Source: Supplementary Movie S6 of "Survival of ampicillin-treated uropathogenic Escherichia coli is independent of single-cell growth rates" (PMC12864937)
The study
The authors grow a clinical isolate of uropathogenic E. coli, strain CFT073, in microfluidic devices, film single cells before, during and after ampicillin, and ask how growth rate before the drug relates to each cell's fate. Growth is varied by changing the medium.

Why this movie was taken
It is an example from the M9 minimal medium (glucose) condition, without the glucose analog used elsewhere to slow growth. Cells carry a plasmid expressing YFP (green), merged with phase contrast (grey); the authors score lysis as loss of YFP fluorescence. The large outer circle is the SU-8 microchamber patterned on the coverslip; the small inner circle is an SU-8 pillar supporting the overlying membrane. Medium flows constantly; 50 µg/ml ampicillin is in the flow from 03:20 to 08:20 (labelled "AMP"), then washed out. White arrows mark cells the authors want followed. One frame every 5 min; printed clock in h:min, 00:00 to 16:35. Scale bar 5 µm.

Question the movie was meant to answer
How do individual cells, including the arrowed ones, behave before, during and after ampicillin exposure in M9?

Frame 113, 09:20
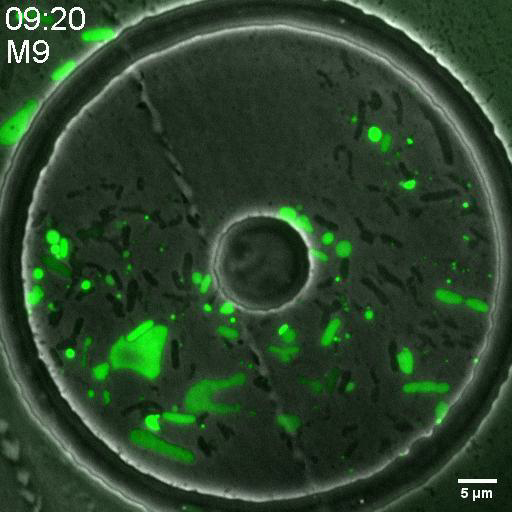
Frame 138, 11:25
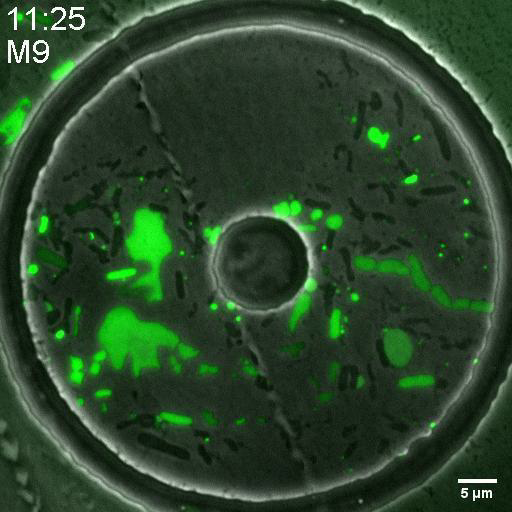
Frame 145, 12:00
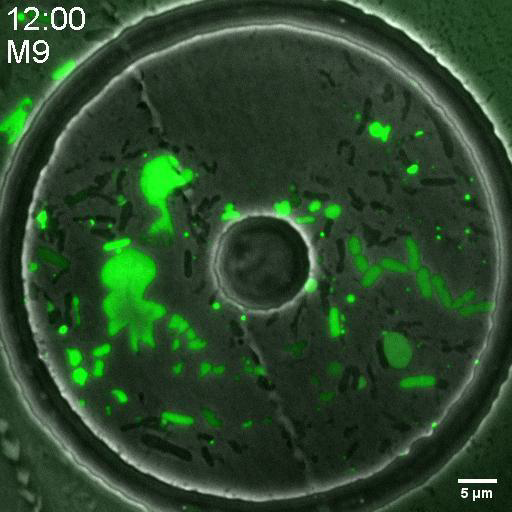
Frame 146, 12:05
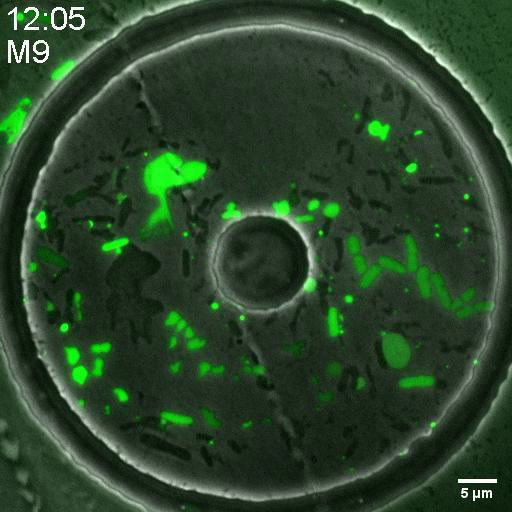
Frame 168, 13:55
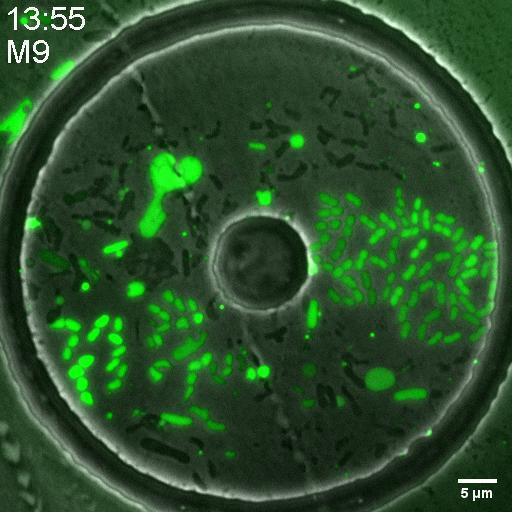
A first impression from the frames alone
Fragments shed by wall-deficient bodies found a second survivor population. Frames show irregular sealed pieces left behind by two large deformed bodies (11:25-12:05). They multiply, become ovals and short rods by 13:55, and form about 150 mostly rod-shaped cells by 16:00. Survival here did not need an intact rod or pre-drug dormancy. L-form-like ampicillin survivors producing rods are reported in another E. coli strain. Here the route appears in a uropathogenic isolate in ordinary M9 with no deliberate osmoprotectant. Absence of wall is inferred from shape only.

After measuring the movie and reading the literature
Pieces shed by misshapen survivors regrow as rods
After ampicillin is washed out, two giant shapeless E. coli cells in this chamber leave pieces behind and later burst, while some of the pieces divide back into rod-shaped bacteria; the paper itself reports this, as does an earlier study in laboratory strains.

The observation holds, but it is already in the source paper. The causal tests (wall label, DNA dye, blocking wall synthesis after washout) cannot be run on this movie, and the late cells were not traced back one by one.

While ampicillin flows, a rod near the lower-left wall bulges from its side at about 06:00, and its contents move into a bright angular body that leaves a dim shell. A second, dimmer body forms at the scratch by the pillar and moves left around washout. From about 09:05 the first body's tail pinches off an angular piece, which becomes two, then four by 11:25. The second leaves pieces at about 09:25-10:05 and 11:25-11:50. One piece of the first body and at least three of the second were followed into dividing groups. They pass through irregular and oval forms to mostly short rods, roughly 150 cells by 16:00 on an imperfect count.

Several results limit the claim. Two tiny specks did not grow, and one larger piece grew but apparently had made no rods by 14:15-14:55. A star-shaped giant body vanished and a swollen oval made no pieces, so about two of four conspicuous giant bodies here did this. Most automated tracks failed. Untraced specks and a body entering from the right could have added some cells. Still, neither of two bright neighbouring rods divided while followed, so hidden rods are unlikely to be the main source.

Both parents lost their YFP after shedding, at 12:00-12:05 and 13:55-14:05. One parent in Movie S12 did the same. In Movie S14 a body broke up into surviving pieces without an evident doomed remainder, so this is not a rule.

Shedding followed by rods is clear in two of five other movies, S12 and S14, probable in S7, and not seen in S8 or S10. S10 shows giant bodies that found nothing.

That an intact rod shape is not needed, and that the source clusters were dividing before the drug, is supported. Wall loss is inferred. A partial wall and help from confinement remain possible; the authors raise the latter.

The source text, citing Movies S6 and S7, describes regrowth after fragmentation of amoeboid L-form shapes, irregular first and normal later. The nearest other paper, eLife 2025, describes left-behind body parts of crawling L-form-like cells founding rods in lab E. coli, also in M9. Nothing in the submitted finding goes beyond these. The remaining question, whether shedding rescues lineages of doomed giants, rests on three bodies.

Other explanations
1) Small intact rods hidden beside the bodies founded the population. For: rods lie nearby, some dim specks were not traced, and a bright body enters from the right at frames 148-155. Against: founding pieces are seen detaching and dividing, and 0 of 2 bright neighbouring rods divided while followed. As the main source 0.06; a minor contribution is not excluded.
2) The bodies are deformed but fully walled cells squeezed under the membrane. For: compression alone makes E. coli pancake-shaped and reversible (PMC4471898, abstract only); the authors raise device geometry. Against: shapes appear only after ampicillin and body 1 bulges out of a rod that leaves a shell. Fully walled 0.05; partly walled is plausible and unresolved. This concerns the wall, not who founded the cells.
3) Passive tearing by flow or drifting debris. For: pieces trail behind creeping bodies. Against: pieces keep dividing after separation. It may aid detachment; as the whole account 0.04.
4) Imaging artefact: the four blurred frames are not the evidence for the pinch-offs, and ghosts persist. 0.01.

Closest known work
PMC12864937 (source, opened): same movie, same claim.
Nearest other paper, PMC12074638 (eLife 2025, passages read; videos not opened): in E. coli MG1655 and MF1, L-form-like cells crawl like amoebae, leave parts of their bodies behind, and rod-shaped populations emerge from the small left-behind bodies, in M9 too, from cells growing before ampicillin. Same route and similar microchambers; the strain differs. What is left as new for the submitted finding: nothing beyond the uropathogenic isolate, which the source paper already reports.
PMC9603335 (passages read): about 80% of 45 clinical E. coli strains proliferate as L-forms and most cultures revert; uses osmoprotective medium and meropenem.
PMC11589767 (passages read): ameba-like wall-less E. coli regain shape by septal wall synthesis; 3.0% (fosfomycin) to 21.5% (cefsulodin) of L-forms revert; high-osmolarity medium, lab strain.
PMC7991099 and PMC6463199 (openings only): reversion of L-forms and giant protoplasts to rods.

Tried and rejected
Hidden intact rods as main founders: rejected by following pieces and neighbouring rods. Automated tracking: a check returned nothing; a check mostly mislinked, so only the two speck tracks and the YFP loss are used. Counting: watershed under-split late frames; spot count kept as approximate. 'All viable pieces become rods': rejected, since one grew without doing so. 'Giant parents always die while pieces live': rejected by MovieS14. Search for an L-form report in UPEC or urine: nothing relevant among the papers returned.

